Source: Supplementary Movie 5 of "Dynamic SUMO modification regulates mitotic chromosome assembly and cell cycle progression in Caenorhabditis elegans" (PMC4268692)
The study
The authors film the first division of live C. elegans embryos, using RNAi feeding to deplete chosen proteins, to study SUMO, a small protein that is attached to other proteins by enzymes and removed by proteases.

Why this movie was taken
It is part of a test of two candidate SUMO E3 ligases, GEI-17 and MMS-21. This embryo is treated with mms-21 RNAi (the published caption of Movie 4 also says mms-21, but the text assigns Movie 4 to gei-17). The embryo expresses mCherry-SMO-1(GG), the processed form of worm SUMO that can be conjugated, and GFP-β-tubulin, which marks microtubules. Left panel: mCherry (SUMO), grey. Middle panel: GFP (tubulin), grey. Right panel: merge, SUMO red and tubulin green. The area below the white line is black in the first and last frames. One image every 10 s; the printed clock (minutes and seconds) runs from 0'00" to 10'10". No scale bar is given.

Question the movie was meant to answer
Where is SUMO in the embryo over time when MMS-21 is depleted, and does depletion change this?

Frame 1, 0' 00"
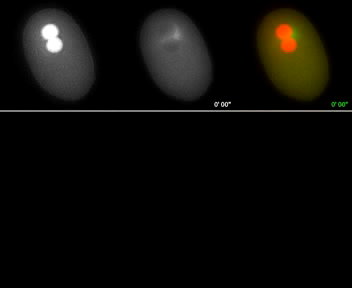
This is a one-cell C. elegans embryo in late prophase: the egg and sperm pronuclei have just met and press against each other near one end, probably the future posterior, where they normally meet. The sperm-derived centrosomes nucleate microtubules that draw the pronuclei together. Normally the joined pair then moves to the cell centre and rotates, the nuclear envelopes break down, and a spindle separates the chromosomes before an unequal division.

SUMO is conjugated to target proteins through E1 and E2 enzymes, often helped by an E3 ligase, and removed by proteases. With MMS-21 depleted, the movie asks whether this E3 is needed to place SUMO as the cell divides; how complete the depletion is cannot be judged here.

For now, mCherry-SMO-1 is strongly concentrated in both pronuclei and dim in the cytoplasm, so nuclear enrichment of SUMO persists under this treatment. The reporter shows total SUMO, both free and conjugated, and the nuclei are too bright to resolve chromosomes. GFP-tubulin forms a focus beside the pronuclear junction, most likely a centrosomal aster, with a fainter arm running between the pronuclei. Tubulin is visibly excluded from at least one pronucleus, which suggests its envelope is still a barrier. No spindle has formed.

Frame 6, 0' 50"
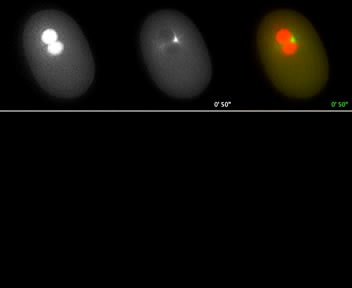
The joined pronuclei are starting to move toward the cell centre, with their envelopes apparently still intact. The pair has shifted a little away from the nearby pole, a slow drift that fits early centration. In other worm embryos, dynein pulling on the astral microtubules drives this movement; that is probably so here, though forces are not seen.

GFP-tubulin now suggests a second, fainter aster across the pronuclear junction from the bright one. If these are the two centrosomes, their axis lies roughly across the egg, so it must still rotate to place the spindle along the long axis; no clear rotation has occurred. The bright aster sharpens abruptly only in the last 10 s, so it may have come into focus rather than suddenly nucleated more microtubules.

Tubulin remains excluded from the pronuclei and mCherry-SMO-1 remains concentrated inside them. MMS-21 RNAi has therefore not abolished nuclear SUMO retention, but chromosome-bound SUMO cannot be assessed yet.

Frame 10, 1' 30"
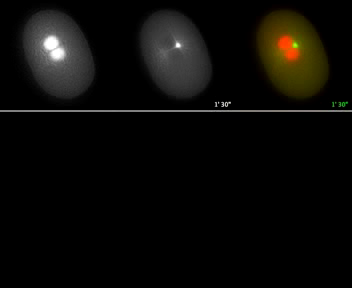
The joined pronuclei are now clearly centring: over 40 s the pair and its bright aster travel together away from the nearby pole, covering roughly half the remaining distance to the cell centre. Their shared movement indicates that the centrosomes stay attached to the nuclear envelopes. In other worm embryos dynein pulls this complex along astral microtubules; here the longer rays spreading from the bright aster fit that mechanism but do not prove it.

Rotation still lags behind centration. The fainter aster persists across the junction, supporting its identity as the second centrosome, and the axis between the two remains roughly across the egg. It is probably faint because it lies out of focus.

mCherry-SMO-1 remains concentrated in two separate pronuclei, with a narrow gap visible between them, so their envelopes probably still hold. Small changes in its brightness reverse between frames and do not indicate SUMO loss. Tubulin exclusion is less distinct at the end, but without SUMO release this is not evidence of envelope breakdown.

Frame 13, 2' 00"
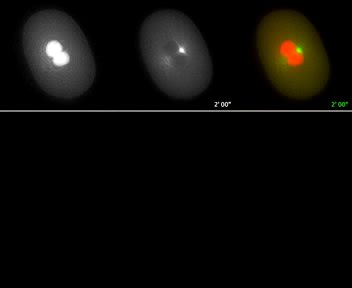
The joined pronuclei have almost reached the cell centre, so centration is nearly complete, while both still act as sealed compartments. They advance steadily with the bright aster attached. GFP-tubulin is now clearly excluded from both pronuclei, and mCherry-SMO-1 shows no release into the cytoplasm, so the weaker exclusion noted at 1' 30" was probably a focus effect.

The second aster now shows short rays across the junction, strengthening its identity as the other centrosome. The axis between the two asters still lies largely across the egg; any tilt is too small to call rotation because the fainter aster is diffuse.

In the last 10 s the gap between the pronuclei closes and the tubulin line running through it fades. The pronuclei may be pressing closer together and displacing microtubules, but a slight tilt and the very bright SUMO signal could also hide the gap; this is not evidence of envelope breakdown. Nuclear SUMO enrichment thus persists through centration under MMS-21 RNAi.

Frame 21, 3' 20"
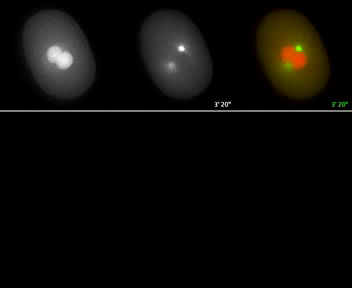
The joined pronuclei have reached the cell centre and begun rotating. After about 2' 30" the bright aster reverses toward the pole the pair came from while the fainter one moves away from it, and the pronuclei pivot in the same sense. Their axis has turned roughly 25° but remains oblique, nearly 60° from the long axis. Cortical dynein pulling unequally on astral microtubules probably supplies the torque. The fainter aster has also become more distinct, through centrosome maturation or better focus.

The nuclear envelopes are probably becoming permeable, the pronucleus nearer the original pole ahead of its partner. Its tubulin-free shadow fades from about 2' 50", while the other stays dark to 3' 00" and fades by 3' 20". From about 3' 10" mCherry-SMO-1 dims, again slightly earlier in the first, then in both. That one is probably the sperm pronucleus, which in other worm embryos is the first to admit tubulin (PMC8956289). A tilt out of focus could also weaken its shadow, since no SUMO loss shows until 3' 10", although the saturated signal would hide a small one. The cytoplasm does not darken in parallel, which argues against general bleaching. The pronuclei keep their round outlines, so breakdown is only starting. No chromosomal SUMO is resolved yet.

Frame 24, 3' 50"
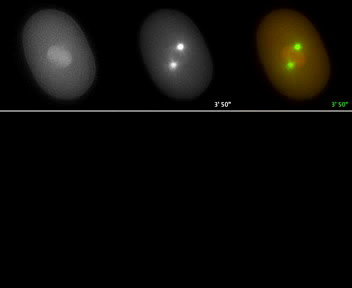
The nuclear envelopes are now losing their barrier function, and the embryo is entering prometaphase. mCherry-SMO-1 falls steadily in both pronuclei over 30 s, from intense to only modestly above the cytoplasm, while the cytoplasmic signal rises slightly. That supports release into the cytoplasm over bleaching, and suggests much of the nuclear SUMO was free or on soluble proteins. The cleft between the pronuclei also blurs into one shared outline. The residual enrichment could be slow mixing within envelope remnants, which persist around the early spindle in other worm embryos, or SUMO still bound there; no chromosomal pattern is resolved.

Faint GFP-tubulin now appears between the asters, probably the first microtubules entering the nuclear space, but no spindle is distinct. The weaker aster sharpens abruptly in the last 10 s, probably by coming into focus. The asters' axis turns roughly another 10° yet remains oblique, so the spindle will start assembling before alignment is complete. MMS-21 RNAi has not prevented SUMO release.

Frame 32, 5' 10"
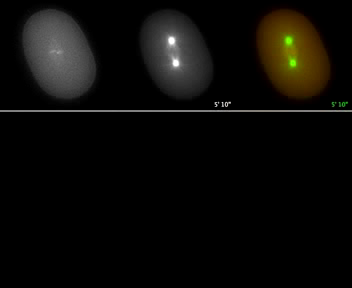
The embryo has passed from prometaphase to a metaphase-like spindle, and mCherry-SMO-1 now marks a narrow band midway between the poles, running across the spindle axis. The residual nuclear SUMO first faded into a diffuse cloud by about 4' 30", as expected for a mixing soluble pool. A faint cleft along the spindle axis divides this cloud between about 4' 20" and 4' 40", and the band emerging at 4' 50" has two halves, one on each side, still distinct at 5' 10". They are most likely the egg and sperm chromosome sets congressing side by side: in other worm embryos, membrane remnants persist between the parental chromosomes until about alignment (PMC8956289). No DNA or membrane marker confirms this. Freely diffusing SUMO could not hold such lines, so this pool is bound, probably conjugated to chromosomal proteins. New conjugation and the gathering of already SUMO-bearing chromosomes could both sharpen it.

GFP-tubulin arcs enclosing the nuclear space narrow into a compact spindle. The poles turn another 30° or so, close to the long axis, and their spacing grows by nearly a fifth, mostly after 4' 40". No chromosome separation is visible. MMS-21 RNAi has therefore not abolished this SUMO band; without a control, a partial reduction cannot be excluded.

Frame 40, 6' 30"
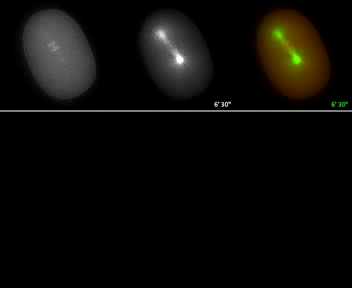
The embryo completes metaphase and enters anaphase. The two half-bands of mCherry-SMO-1 join by 5' 40" into one bright, narrow plate that keeps brightening to 6' 00", consistent with tighter chromosome alignment. SUMO in the whole spindle centre rises by less than a fifth meanwhile, so the plate mainly concentrates SUMO already nearby; conjugation of the surrounding diffuse pool could contribute. The plate thickens at 6' 10" and is two parallel bands by 6' 20", most likely the separating sister chromatids.

Each anaphase band is much dimmer than the plate while the cytoplasm hardly changes, so bleaching is unlikely. At 6' 20" the spindle centre still holds about four fifths of its peak SUMO, so division between two sets explains much of the first drop. By 6' 30" only about three fifths remains; SUMO proteases or release of SUMO-bearing proteins may explain this loss, though focus may contribute. Faint signal linking the bands at 6' 30" could be midzone SUMO, but is too weak to assign.

GFP-tubulin shows pole spacing growing by nearly a fifth before anaphase, and by another tenth or so from 6' 00". The spindle swings back and forth across the long axis and shifts toward one end, probably the posterior. The pole nearer that end swings more, fitting unequal cortical pulling seen in other worm embryos; its diffuse look at 6' 30" may be partly defocus. MMS-21 RNAi has not blocked strong metaphase SUMO accumulation or its decline.

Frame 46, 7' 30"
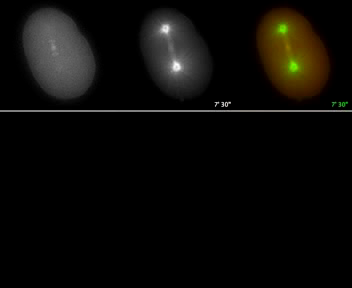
The embryo is in late anaphase and starting cytokinesis, with SUMO now between the separating chromosome sets. GFP-tubulin shows pole spacing growing by another quarter or so, fairly steadily, while the bridge between the poles thins as the spindle is remodelled into a midzone. The spindle rocks hardest as this stretch begins: from 6' 30" to 6' 40" its probable posterior pole crosses about a seventh of the egg's width. It then keeps rocking through smaller arcs, though images 10 s apart may miss the extremes. Both poles end as hollow rings with longer astral rays, fitting centrosome expansion, though better focus may help.

mCherry-SMO-1 on the two bands fades while a faint streak along the axis persists from about 7' 00". By 7' 30" it is a central spot flanked by two weak bands, strengthening the midzone reading of the faint link at 6' 30". The bands' return could be focus or early nuclear SUMO recovery. In other worm embryos, SUMO joins midzone proteins such as AIR-2/Aurora B. MMS-21 RNAi has therefore not abolished midzone SUMO.

From about 7' 10" the cortex indents on one side, level with the midzone: probably an asymmetric early cleavage furrow.

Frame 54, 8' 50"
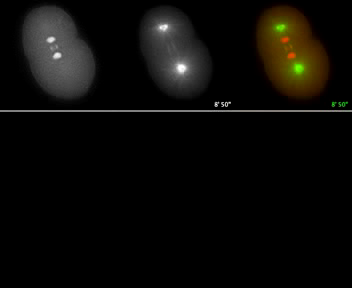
The embryo is in telophase: the daughter nuclei are re-forming and reaccumulating SUMO while cytokinesis advances. mCherry-SMO-1 on the separating chromosome sets is weak until 7' 40", then rises with each image from 8' 00", as the thin bands thicken into bright ovals. This supports the earlier reading of early nuclear recovery. Rebuilt envelopes importing SUMO probably explain it, though renewed conjugation to chromatin could contribute.

The central SUMO spot splits from about 8' 10" into two short streaks that move apart, alongside two parallel GFP-tubulin strands. The midzone bundles have probably opened into a hollow sleeve, seen here in optical section, with SUMO on or near them. Midzone SUMO therefore persists under MMS-21 RNAi.

Pole spacing grows about 15%, almost all of it by 8' 40", and rocking subsides. The probable posterior centrosome flattens across the axis, as in other worm embryos, while the anterior one stays compact. The furrow deepens on one side, confirming asymmetric ingression, but has not reached the midzone.

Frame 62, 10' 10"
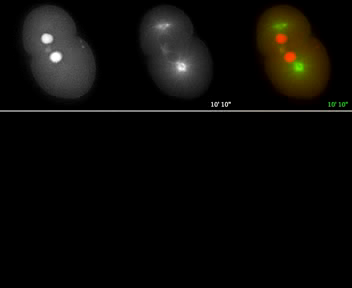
The embryo is in the last stages of its first division: the furrow presses on the midzone while the daughter nuclei rebuild and refill with SUMO. The nuclei grow steadily from small ovals to bright spheres about 1.5 times wider, with mCherry-SMO-1 enriched throughout. That fits resealed envelopes importing SUMO as chromatin decondenses.

From 9' 10" the midzone strand nearer the deeper furrow bows inward, and the two strands converge by 9' 30". The furrow probably gathers the bundles and pushes them toward the opposite side, where an indentation deepens from about 9' 00". Midzone SUMO brightens as the strands gather, then from 9' 40" becomes a single smear and falls back to about its 8' 50" level. It is therefore mostly concentrated and spread again rather than lost. Without a membrane marker, complete separation is not resolved.

Pole spacing no longer grows, so elongation is over. The centrosome in the smaller daughter flattens further and dims, while the other stays a compact ring, supporting the posterior (P1) and anterior (AB) assignments.

Under mms-21 RNAi, SUMO thus completed its cycle from nuclei to metaphase plate, midzone and back. If depletion was effective, another E3, perhaps GEI-17, can support it; subtler changes need a control.

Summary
The one-cell embryo brings its genomes together, separates them on a microtubule spindle and divides unequally. Meanwhile SUMO moves between nuclei, cytoplasm, mitotic chromosomes and midzone. At 0'00" mCherry-SMO-1 fills both pronuclei. The pair centres with its asters by about 2'30", probably pulled by dynein, then rotates. The nuclear envelopes become permeable: tubulin exclusion weakens first in the posterior pronucleus, perhaps from 2'50", and SUMO leaks from 3'10" and spreads into the cytoplasm by 3'50". Freely diffusing SUMO cannot hold a narrow line, so the band emerging from 4'50" is bound, probably conjugated to chromosomal proteins. It begins as two halves, probably the two parental chromosome sets, which join by 5'40" into a plate that peaks at 6'00" and splits at about 6'20" into two dimmer bands.

As the poles spread, SUMO marks the midzone. From 8'00" the daughter nuclei refill, probably by import through rebuilt envelopes. The furrow deepens mainly on one side and gathers the midzone. By 10'10" a larger AB and smaller P1, with SUMO-rich nuclei, are still joined by a SUMO-marked midzone; complete separation is not resolved.

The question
The movie shows clearly where SUMO goes under mms-21 RNAi: pronuclei (0'00" to 3'10"), cytoplasm with a fading nuclear cloud (3'20" to 4'40"), metaphase plate (4'50" to 6'10"), separating bands (6'20"), midzone (from about 7'00") and daughter nuclei (8'00" to 10'10"). No step is abolished, so MMS-21 seems dispensable for this pattern if depletion worked.

The paper's other movies support this. In Movie 2, with no RNAi named, the plate is similarly bright (about 2.9 times its surroundings, against 2.7 here), fades similarly at anaphase, and SUMO leak to chromosome separation takes about 210 s, against about 190 s here. Movie 8, also with no RNAi named, shows the same bands linked by midzone SUMO. In Movie 4, assigned to gei-17 RNAi by the text though not by its caption, no plate or midzone SUMO appears, as in ubc-9 RNAi (Movie 3), yet daughter nuclei refill. GEI-17 is therefore the likelier E3 for mitotic SUMO; it is also the key E3 in worm oocyte meiosis (PMC5222697). With one embryo each and display-scaled images, modest changes remain open. Deciding needs many embryos, proof of MMS-21 loss and a conjugation-defective SUMO.

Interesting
1. Chromosomal SUMO peaks after alignment (6'00") and drops at anaphase; SUMO in the spindle centre falls to about three fifths within 30 s. Splitting cannot explain that loss, so timed protease activity or release of SUMO-bearing proteins is likely, though focus contributes. Movie 2 declines similarly, so this is probably not due to the RNAi. Test: total SUMO per chromosome with a histone marker in z-stacks, with and without protease depletion.

2. Envelope permeabilization precedes full alignment: the aster axis is nearly 60° off the long axis as SUMO starts to leak and about 45° off at 3'50"; the spindle corrects this later. In Movie 2 the pronuclear pair is only about 20° from full rotation at that stage. Whether this is normal variation or due to the RNAi is unknown. Test: compare angle at breakdown across many control and depleted embryos.

3. At 10'10" tiny mCherry-SMO-1 spots lie at the AB edge near the furrow, and a similar spot appears in P1 between 8'40" and 9'30". Movie 8 has such spots too, so they are probably cytoplasmic aggregates or vesicles unrelated to the RNAi. Confidence is low. Test: z-stacks with membrane markers, plus an mCherry-only control.

